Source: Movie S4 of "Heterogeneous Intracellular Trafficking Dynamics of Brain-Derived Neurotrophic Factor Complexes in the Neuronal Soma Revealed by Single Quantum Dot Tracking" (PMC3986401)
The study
The authors attach brain-derived neurotrophic factor (BDNF), the ligand of the TrkB receptor, to fluorescent quantum dots (QDs) and track single QD-BDNF complexes in live cultured rat nodose ganglion sensory neurons.

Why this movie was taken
It is one of the recordings of QD-BDNF inside the cell body (soma). Neurons received a 1-2 min pulse of QD625-BDNF, were washed and filmed at 37°C by epifluorescence with a 100x objective; the trajectories shown come from 3-12 min after the pulse. No inhibitor or genetic change is mentioned. Single greyscale panel: white dots are QD-BDNF. The red line is the computed track of one complex, drawn over the image. The yellow box probably marks the region of interest around it. QDs blink on and off. One fixed focal plane at about mid-height of the cell body, acquired at 18 frames per s; many file frames may be repeats. Printed clock runs from -1.809 s to 219.526 s; its zero point is not explained. Scale bar 5 µm.

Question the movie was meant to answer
How does a single QD-BDNF complex move within the soma over several minutes?

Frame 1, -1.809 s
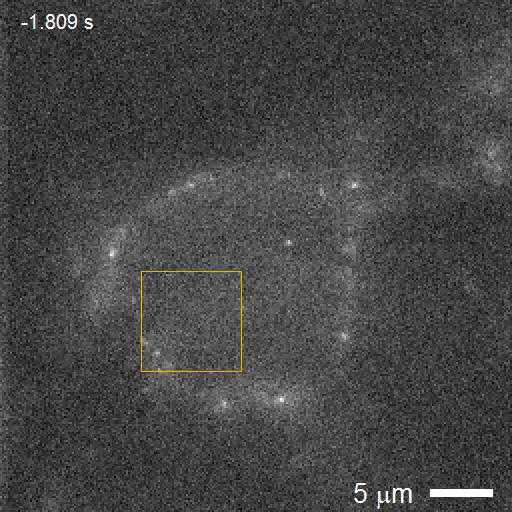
A nodose neuron, a sensory cell of the vagus nerve, has just met a brief pulse of BDNF and is holding most of the visible ligand at its surface. QD-BDNF dots line the rim of a roughly 20 µm soma cut at mid-height, and the hazier rim signal probably comes from complexes on membrane curving out of focus. At least one dot lies well inside the outline, possibly in an endosome already, although one frame cannot prove uptake.

In other neurons, BDNF binding makes TrkB dimerise and phosphorylate itself. The receptor and ligand are then endocytosed, and the resulting signalling endosomes can keep activating Erk and Akt pathways as dynein and kinesin carry them along microtubules. Sorting then leads to recycling or to lysosomes. In a soma, unlike an axon, microtubules run in many directions, so the route is hard to predict. The movie asks whether one complex diffuses, stays tethered or is driven by motors.

The boxed region spans peripheral cytoplasm and a stretch of rim with several dots. The track is only a point just inside that rim, with no clear dot beneath it, so the followed complex may be dark from blinking, out of focus or not yet there. Its movement cannot be judged yet.

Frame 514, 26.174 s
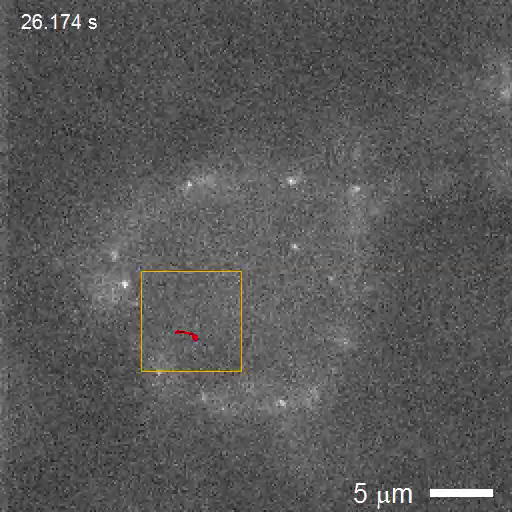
The neuron appears to haul this BDNF complex along a short stretch of cytoskeleton in little more than a second and then hold it. A dot shows at the start point at 0.9 s. Between about 1.3 and 2.4 s the track then grows about 1.5 µm in a gently curved, unbranched line with the dot at its leading end, roughly 1.3 µm/s. Over the next 24 s the end only thickens into a knot about half a micrometre wide. A complex so confined afterwards is unlikely to have covered the first stretch by diffusion. The speed also matches the active phases of QD-BDNF in other sensory-neuron cell bodies, about 1.1 µm/s for about 2 s [PMC9008462], so a motor-driven run followed by a pause fits better. The path leads deeper into the cytoplasm in this mid-height plane, which favours an endosome over surface membrane.

Dynein or kinesin could have pulled it, since microtubule polarity here is unknown. The pause may reflect detached motors, opposing motors, or tethering to actin or another organelle. A dot marks the knot for the first few seconds, but later the QD is too dim to confirm it. Most visible BDNF still lines the rim, and the deeper dot lies only about half a micrometre from its earlier place, so rapid transport is not shared by all complexes.

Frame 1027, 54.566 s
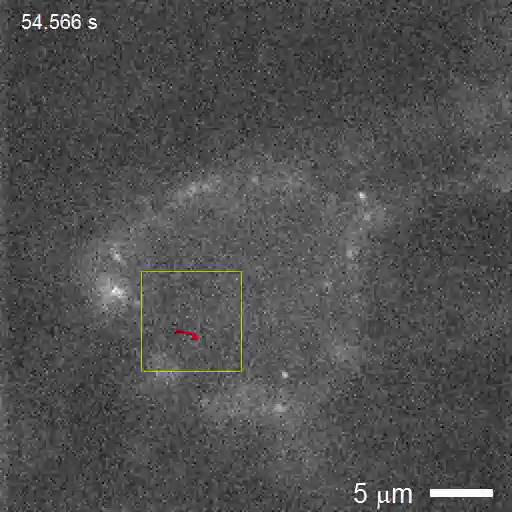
The neuron is still holding this BDNF complex where its short run ended: over 28 s the track gains no visible length, and its knot stays about half a micrometre wide. A faint dot beside the knot at 35.8 s, and a weak but steady glow there over the last 15 s, show that the complex is present rather than merely untracked. The stop now exceeds 50 s, far longer than the run of about a second, so a stable hold, such as tethering to actin or another organelle or docking at a sorting endosome, is more likely than a brief motor slip. Freely diffusing cargo would probably have wandered.

The deeper dot noted earlier was in place at 44.9 s but is absent at 49.6 and 54.6 s, and a dot appears just inside the opposite rim at 54.6 s. Blinking or focal drift could explain both, so neither shows transport. Most ligand remains peripheral.

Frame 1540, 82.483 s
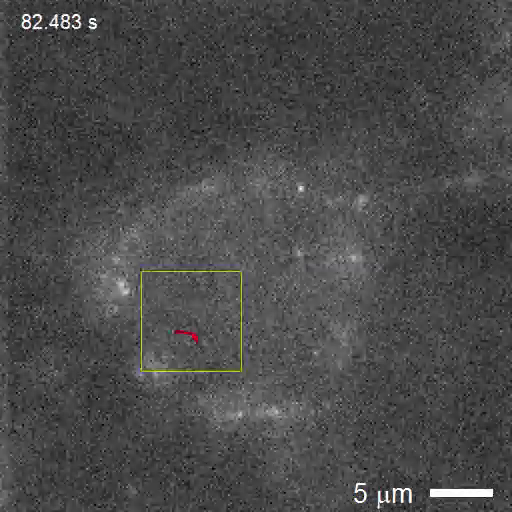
The neuron keeps this BDNF complex held, and the small shift of the track's end late in the interval is probably the soma moving rather than the cargo. The end stays in the same knot through 77.9 s, and a dot at the knot at 68.3 s, with light there throughout the interval, shows that the complex is still present. By 82.5 s the track has a short tail, about 0.2 µm beyond the knot and bent away from the line of the first run. Several rim complexes and a deep one have crept about 0.1-0.4 µm the same way over these 28 s, so slow drift of the cell is the likeliest explanation. Local jitter on a loose tether remains possible. A tether or docking site still fits better than free diffusion.

A dot deep in the soma, possibly the one lost earlier, is seen near one spot at 63.8, 68.3, 77.9 and 82.5 s. If it is internalised, it too is being held, its gaps probably blinking. Other BDNF remains mostly at the rim, with no clear wave of inward transport.

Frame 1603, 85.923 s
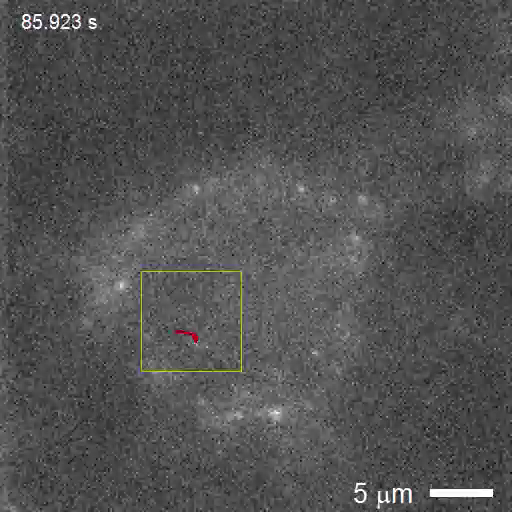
The neuron is still holding the BDNF complex, so the small shift in the last note was not the start of a sustained run. At the speed of the first run, 3.4 s would have carried it more than 4 µm, yet the track gains almost no length. A dot beside the track's end at 83.6, 84.8, 85.2 and 85.9 s suggests the complex is truly there rather than just untracked. Slow creep of the soma fits the shift best, although a slip on a loose tether or slight movement of the organelle it is docked to cannot be excluded.

The deeper dot is no longer evident after 82.5 s, probably from blinking or defocus. Near the opposite rim, one dot reappears at much the same spot while a neighbour shows only at 84.0 and 84.8 s. Two intermittently visible complexes explain this better than one jumping between sites. Most ligand stays peripheral.

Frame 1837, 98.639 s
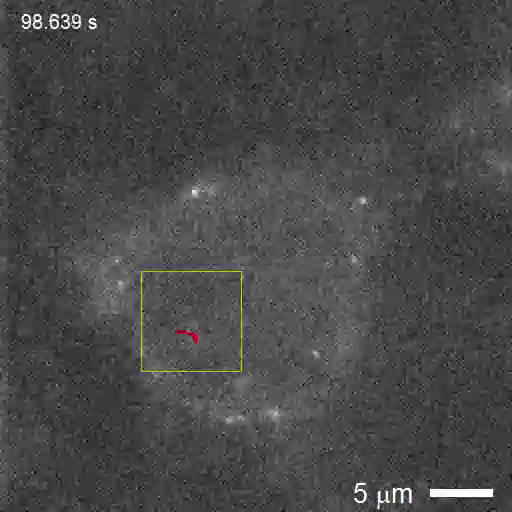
The neuron keeps the tracked BDNF complex held, with no clear net movement over nearly 13 s. The track keeps the same short bend and gains hardly any length, which weakens the idea that the earlier shift began a motor-driven run. Apart from that shift, the hold has lasted over 90 s. The QD is faint in any one frame, but light persists at the track's end across the interval, so the stillness belongs to the complex and is not just a dark QD.

Several other complexes in the soma are also staying put. A pair at the rim nearest the box, about 2 µm apart, flickers but returns to the same positions, as does the dot just inside the opposite rim. Receptors diffusing freely in the membrane would probably have wandered a micrometre or more in this time. These complexes are therefore probably confined, perhaps in clathrin-coated pits, on an actin-bound membrane patch or in docked endosomes beneath the surface. Epifluorescence cannot separate these, and uptake is not shown.

The exception lies at the base of what is probably a neurite on the opposite side. From about 86 to 98 s two dim dots in turn appear to move about 1.5 µm outward, away from the soma, perhaps carried by kinesin.

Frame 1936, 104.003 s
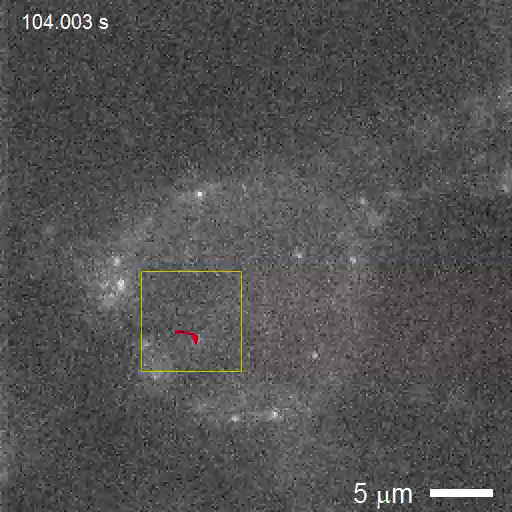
The neuron is still holding the tracked BDNF complex: the track keeps its shape and gains no clear length over 5.4 s, although a run at the initial speed would have added about 7 µm. Faint light beside the track's end at 104.0 s is consistent with the complex being there. Apart from the small shift, the hold has now reached about 100 s, which continues to favour a tether or a docked organelle over diffusion or active hauling.

A dot deep in the soma is faint at 99.8 s and clear at 104.0 s in nearly the same spot, so this complex too is probably confined and blinking, or moving slightly in and out of focus. The rim pair near the box and the dot inside the opposite rim also return to their positions. A dot on another stretch of rim lies about 0.4 µm from where it was, which could be local membrane jitter or a neighbouring complex lighting up. None of this demonstrates uptake.

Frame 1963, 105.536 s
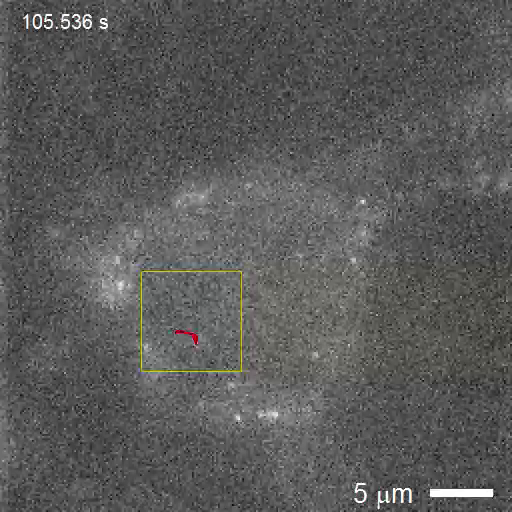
The neuron is still holding the tracked BDNF complex. The track's end shifts by at most about 0.1 µm in 1.5 s, whereas a run at the initial speed would have added about 2 µm. A change this small fits jitter on a loose tether, or simply localisation error, and gives no sign that motors have re-engaged.

The rim now helps separate blinking from transport. One complex on the rim farther from the box is bright at 104.0 s, much dimmer at 104.4 s and bright again at 105.2 s in nearly the same place, so the complex probably stayed close while its QD dimmed. The deep dot likewise varies in brightness without clearly moving, and the dot inside the opposite rim fades at times. Beside one of the rim pair near the box, light spreads along the rim at 105.5 s, probably a neighbouring complex lighting up rather than receptor movement.

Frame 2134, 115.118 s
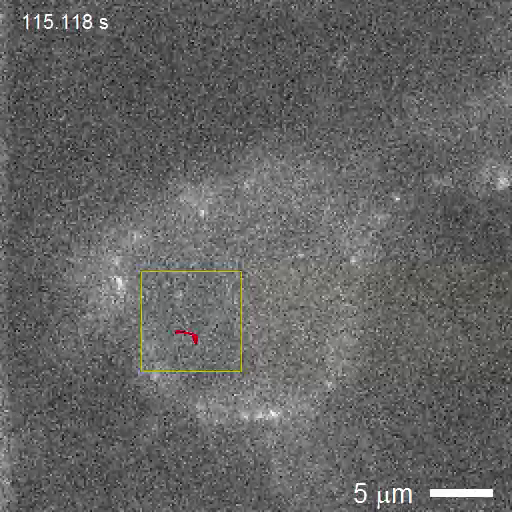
The neuron leaves the tracked BDNF complex parked, with no track growth in 9.6 s and light still at its end, but moves two other complexes. One leaves the rim above the box and travels inward about 1.3 µm by 115.1 s, at roughly 0.1 µm/s, slowing as it goes. It can be followed almost frame to frame, so it is not two neighbours blinking in turn, and nearby rim dots hold their places, so whole-cell drift is not the cause. This is the first clear sign here of ligand moving inward from the rim, probably in a newly formed endosome carried through cortical actin or hauled slowly by motors, although movement along folded membrane remains possible.

At the base of the probable neurite on the opposite side, another dot moves about 1.6 µm away from the soma until about 112 s. It then reverses and returns roughly 2 µm by 115 s, at about 0.6 µm/s. A reversal along one line suggests a vesicle pulled in turn by kinesin and dynein, though sliding in the neurite's membrane cannot be ruled out.

The deep dot blinks at one spot, and a new dot lights up in the cytoplasm near the top of the box from about 113 s.

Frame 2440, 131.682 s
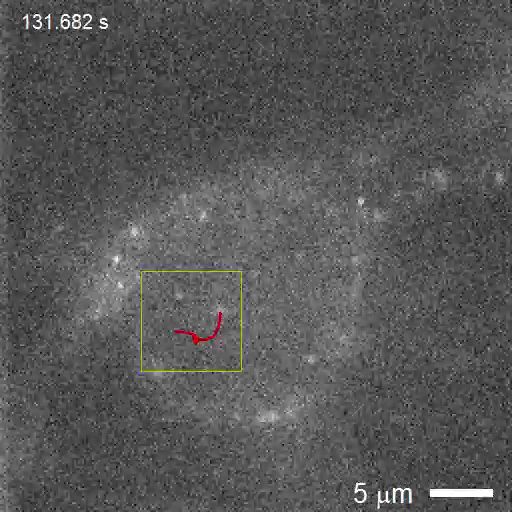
The neuron has released the tracked BDNF complex after nearly two minutes of holding and is hauling it deeper into the soma. The track is unchanged at 117.8 s, then grows about 0.7 µm by 120.5 s and about 0.5 µm more by 123.6 s. It stalls until 126.3 s, then turns sharply and adds roughly 2 µm by 131.7 s, at 0.3-0.5 µm/s, well below the 1.3 µm/s of the first run. A dot at the leading end at 123.6, 129.0 and 131.7 s confirms the complex is really travelling.

Smooth, directed bouts separated by a stall favour motors pulling an endosome, so the earlier hold was a reversible tether or motor disengagement rather than a permanent dock. The slower pace could mean frequent brief pauses, opposing motors or crowding. The bend could be a curved microtubule or a switch between crossing ones; dynein and kinesin cannot be told apart.

Other complexes stay put: the dot that moved inward from the rim has stopped, the new dot near the top of the box keeps its place about 3-4 µm from the cargo, and a deep dot at 120.5 and 129.0 s occupies one spot. Release therefore seems specific to this cargo. New bright dots near the opposite upper rim cannot be linked reliably to the neurite dot.

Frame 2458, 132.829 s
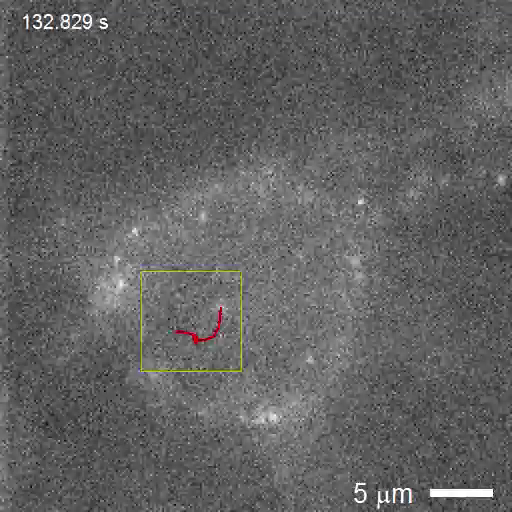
The neuron is still pulling the tracked BDNF complex along the path it took after the bend, but the run seems to be losing speed. The track extends about 0.4 µm in 1.15 s, near the earlier average speed. Most of that gain comes in the first 0.4 s, and the last 0.8 s adds only about 0.1 µm, close to localisation error. Light at the leading end throughout shows that the complex is present, so the slowing is not simply a dark QD. The added path is nearly straight, which fits motors following one microtubule. The slowing could mean that they are stepping intermittently, meeting an obstacle or being opposed by other motors. It is too brief to call a new hold.

A second complex about 3 µm away stays put, as does the rim pair, so the tracked movement is not cell drift. A complex near the opposite upper rim goes dark and returns at the same site, which suggests blinking on a confined receptor.

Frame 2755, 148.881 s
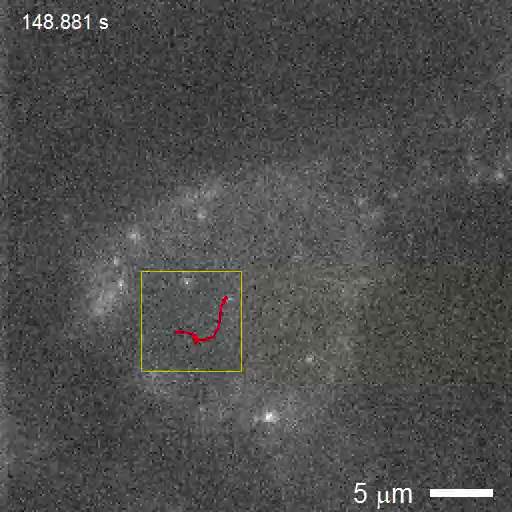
The neuron finishes hauling the tracked BDNF complex and holds it again, so the slowing in the last note was the start of a stop. The track gains about 0.6 µm by 135.5 s, roughly 0.2 µm/s, then only a few tenths more, leaving a small knot at its end. Light at that tip at 138.2 and 140.9 s and in later frames indicates a parked complex rather than a dark QD. The complex has now alternated between holds and directed runs more than once, which fits an endosome that motors engage and release, or that catches at microtubule crossings, actin or other organelles. The motors and tether remain unknown.

The neighbour near the top of the box is last clear at its old site at about 133 s, dims, and from 135 s a dot shines about 1.1 µm farther along, toward the rim above. Either that complex made a short run of its own, or it went dark as another lit up. The dot then holds its new place. The complex that moved inward from the rim remains stopped.

At the base of the probable neurite, a dot runs about 2 µm toward the soma from about 144 s, near 0.4 µm/s, which fits dynein-driven transport. Within the soma, holding is still the common state and runs the exception.

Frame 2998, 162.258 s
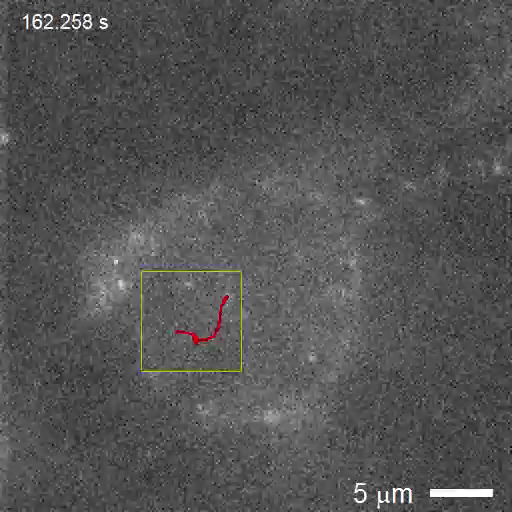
The neuron keeps the tracked BDNF complex parked at the end of its second run: the track gains no clear length in 13.4 s, whereas the speed of that run would have added 4-6 µm. Light stays beside the tip through the interval, so the complex is still there and this second hold has lasted over 20 s. It again fits an endosome that is docked, or whose motors are disengaged or balanced.

The neighbour about 3 µm away also stays in place as it dims. Two complexes deeper in the soma are confined too: one is nearly continuous and shifts only about 0.2 µm, while the other goes dark and returns to the same spot.

The neuron appears to bring a second complex in from the rim above the box. At about 154 s a dot lights up roughly 1.3 µm rimward of the complex that moved inward earlier, which is still visible at its stopping place. The new dot moves inward along the same line at about 0.25 µm/s, dimming on the way, and merges with the first by about 160 s. Two complexes taking one route to one stopping place suggest a shared cytoskeletal track, or a membrane fold, ending at a common dock.

At the neurite base, the inward run continues until about 150 s.

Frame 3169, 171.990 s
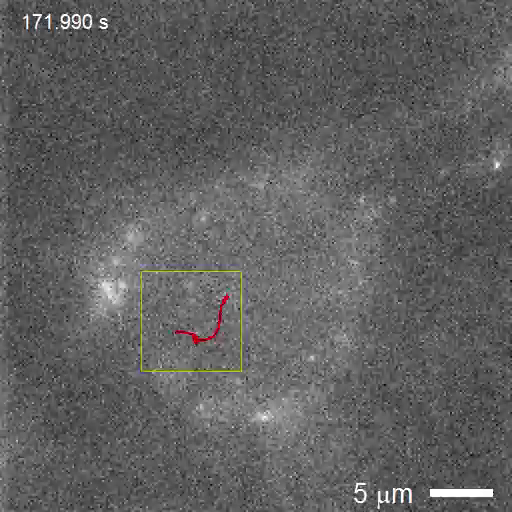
The neuron keeps the tracked BDNF complex parked, with no track growth in nearly 10 s. Its second hold now exceeds 30 s, longer than the run before it. Light beside the tip is weak in single frames but persists through the interval, so the complex is still there, and a docked or motor-disengaged endosome still fits best.

The deep complex also returns to one spot through most of the interval. On the probable neurite, the brightest complex shifts only about 0.3 µm, sideways rather than along the process. It has crept this way for about a minute, with another complex on the process, so the neurite itself is probably swinging slowly. Nearer the soma, a dot at 162.3 s moves about 1.5 µm toward the cell body by 169 s, with a brief backward step, and then stays at one place through 172.0 s. Its nearly continuous path makes inward transport, probably by dynein, likelier than neighbours blinking in turn.

At the rim near the box, brightness peaks at different points in turn, probably several clustered complexes blinking independently rather than new binding or movement.

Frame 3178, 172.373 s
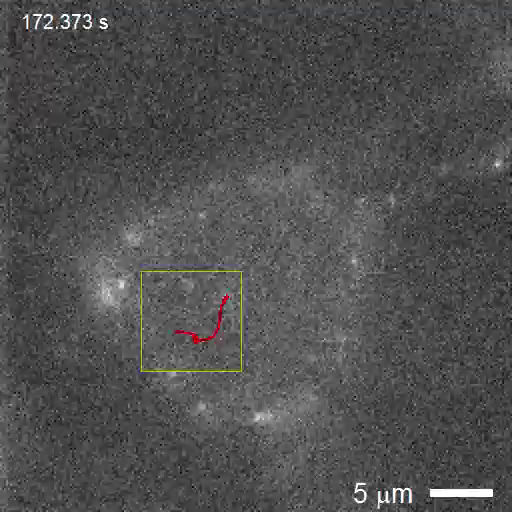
The neuron shows no detectable transport in this 0.4 s. The tracked BDNF complex keeps the same track, but even a run at its earlier speed would have added only about 0.15 µm, so this barely extends the evidence for the hold.

The interval is more useful for reading the rim. In the cluster beside the box, the brightest site dims while one about 1.2 µm away, already faintly lit, sharpens. A single complex would have to move at about 3 µm/s to make that shift, faster than receptor diffusion would normally allow, so neighbouring QDs blinking independently fit better. This supports the clustered-complex reading in the last note. Similarly, a dot on the rim just below the box brightens as one deeper in the soma fades, too far apart to be the same complex. The dot on the probable neurite and the one nearer the soma both stay put, so the possible inward movement there has not visibly continued.

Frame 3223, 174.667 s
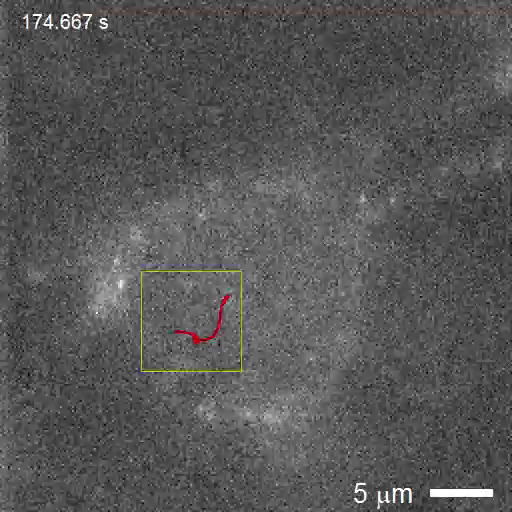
The neuron keeps the tracked BDNF complex parked. Over 2.3 s its track gains no length, although a run at the earlier speed would have added about 0.7-1.1 µm, a shortfall well above localisation error. Light beside the tip remains weak, so a dark QD cannot be excluded, but a docked or motor-disengaged endosome still fits best.

The rim beside the box strengthens the case for confined, blinking complexes. Two sites about 2 µm apart sharpen at 173.1 s, blur into the surrounding haze, then sharpen again in the same places at 174.7 s. These receptors are probably held in membrane patches, pits or docked endosomes. A complex deeper in the soma likewise shows at one spot at 173.1, 173.9 and 174.3 s before fading.

On the probable neurite, one dot stays put through 174.3 s and then dims, while two dots near its junction with the soma hold their positions, so no inward transport is evident there.

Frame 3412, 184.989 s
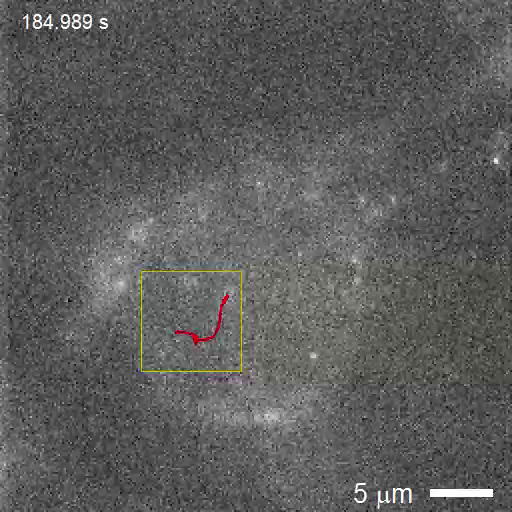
The neuron keeps the tracked BDNF complex parked for another 10.3 s, with no track growth where the second run's speed would have added 3-5 µm. Its second hold now exceeds 40 s. Light beside the tip is faint in any one frame but persists across the interval, so the complex is still there, and a docked or motor-disengaged endosome remains the best fit.

Complexes elsewhere in the neuron are similarly confined. One deep in the soma shows at 176.6, 180.0, 181.5 and 185.0 s within about 0.2 µm, with dark gaps that blinking explains well. A stable tether or docking site would account for such returns better than diffusion. Another near the opposite rim keeps its place, while a neighbour about 1.5 µm away appears intermittently.

On the probable neurite, the brightest complex shifts only about 0.3 µm from 176.6 to 185.0 s, mainly sideways, as the process goes on swinging slowly. The two complexes near its junction with the soma have not moved. The one that travelled inward earlier is therefore now being held where it stopped: it too alternates between a run and a hold.

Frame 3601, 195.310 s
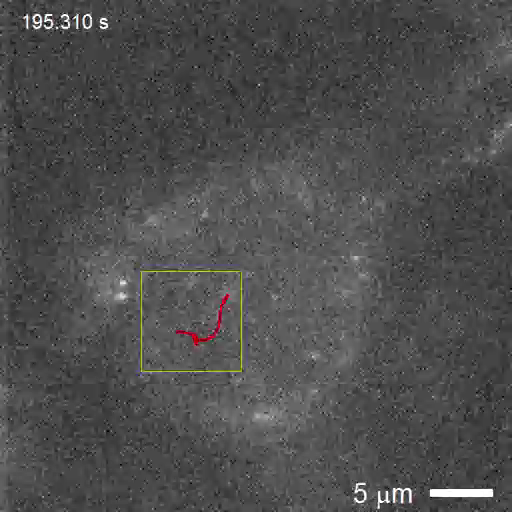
The neuron is still keeping the tracked BDNF complex parked. Its track gains no length in 10.3 s, so the second hold has now lasted over 50 s. Light persists near the tip when the interval is taken as a whole, so the complex is present, and a docked or motor-disengaged endosome remains the best fit. The first hold ended in a new run, so this stop need not be permanent.

The deep complex has disappeared by 186.9 s, then is bright at the same place at 188.4 s and visible there again at 191.9 and 193.8 s. Such returns support confinement with blinking. At the rim beside the box, a broad patch of light gives way by 195.3 s to two distinct spots about 1.1 µm apart, probably clustered complexes whose QDs or focus varied, with no sign of inward movement.

The brightest neurite complex shifts about 0.7 µm, mostly sideways, and dims to less than half its brightness after 192 s. A second complex on the same process shifts the same way, which fits the whole neurite swinging rather than cargo running along it. The dimming is likelier to be blinking or defocus than transport toward the soma.

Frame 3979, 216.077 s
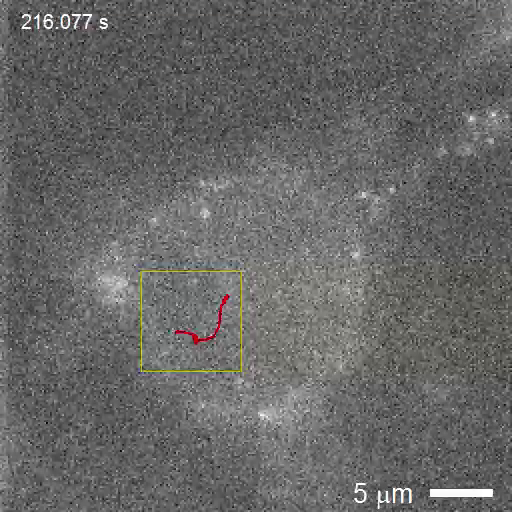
The neuron keeps the tracked BDNF complex parked for another 20.8 s: its track gains no length, where the second run's speed would have added 6-10 µm. Diffuse light stays near the tip throughout, visible beside it at 198.8 and 205.7 s, so the complex is still there but probably somewhat out of focus. After about 205 s this light lies roughly 0.5 µm beyond the end of the drawn track. Other soma complexes creep about 0.2-0.4 µm the same way, so the soma is probably carrying the held complex while the track no longer follows it. The second hold has lasted roughly 75 s, so stable docking or tethering of an endosome is likelier than a brief pause between motor steps.

Other complexes in the soma show the same confinement. One toward the opposite side is faint at 195.3 s and bright at the same spot at 205.7 and 209.2 s, while a deeper one returns to its site at 209.2 s. The rim spots beside the box merge back into haze, without visible inward movement.

The probable neurite keeps swinging. Its brightest complex shifts about 1 µm, mostly sideways, another on the process shifts likewise, and the one held near the soma moves less, as expected for a process pivoting near its base. This is movement of the neurite, not transport along it.

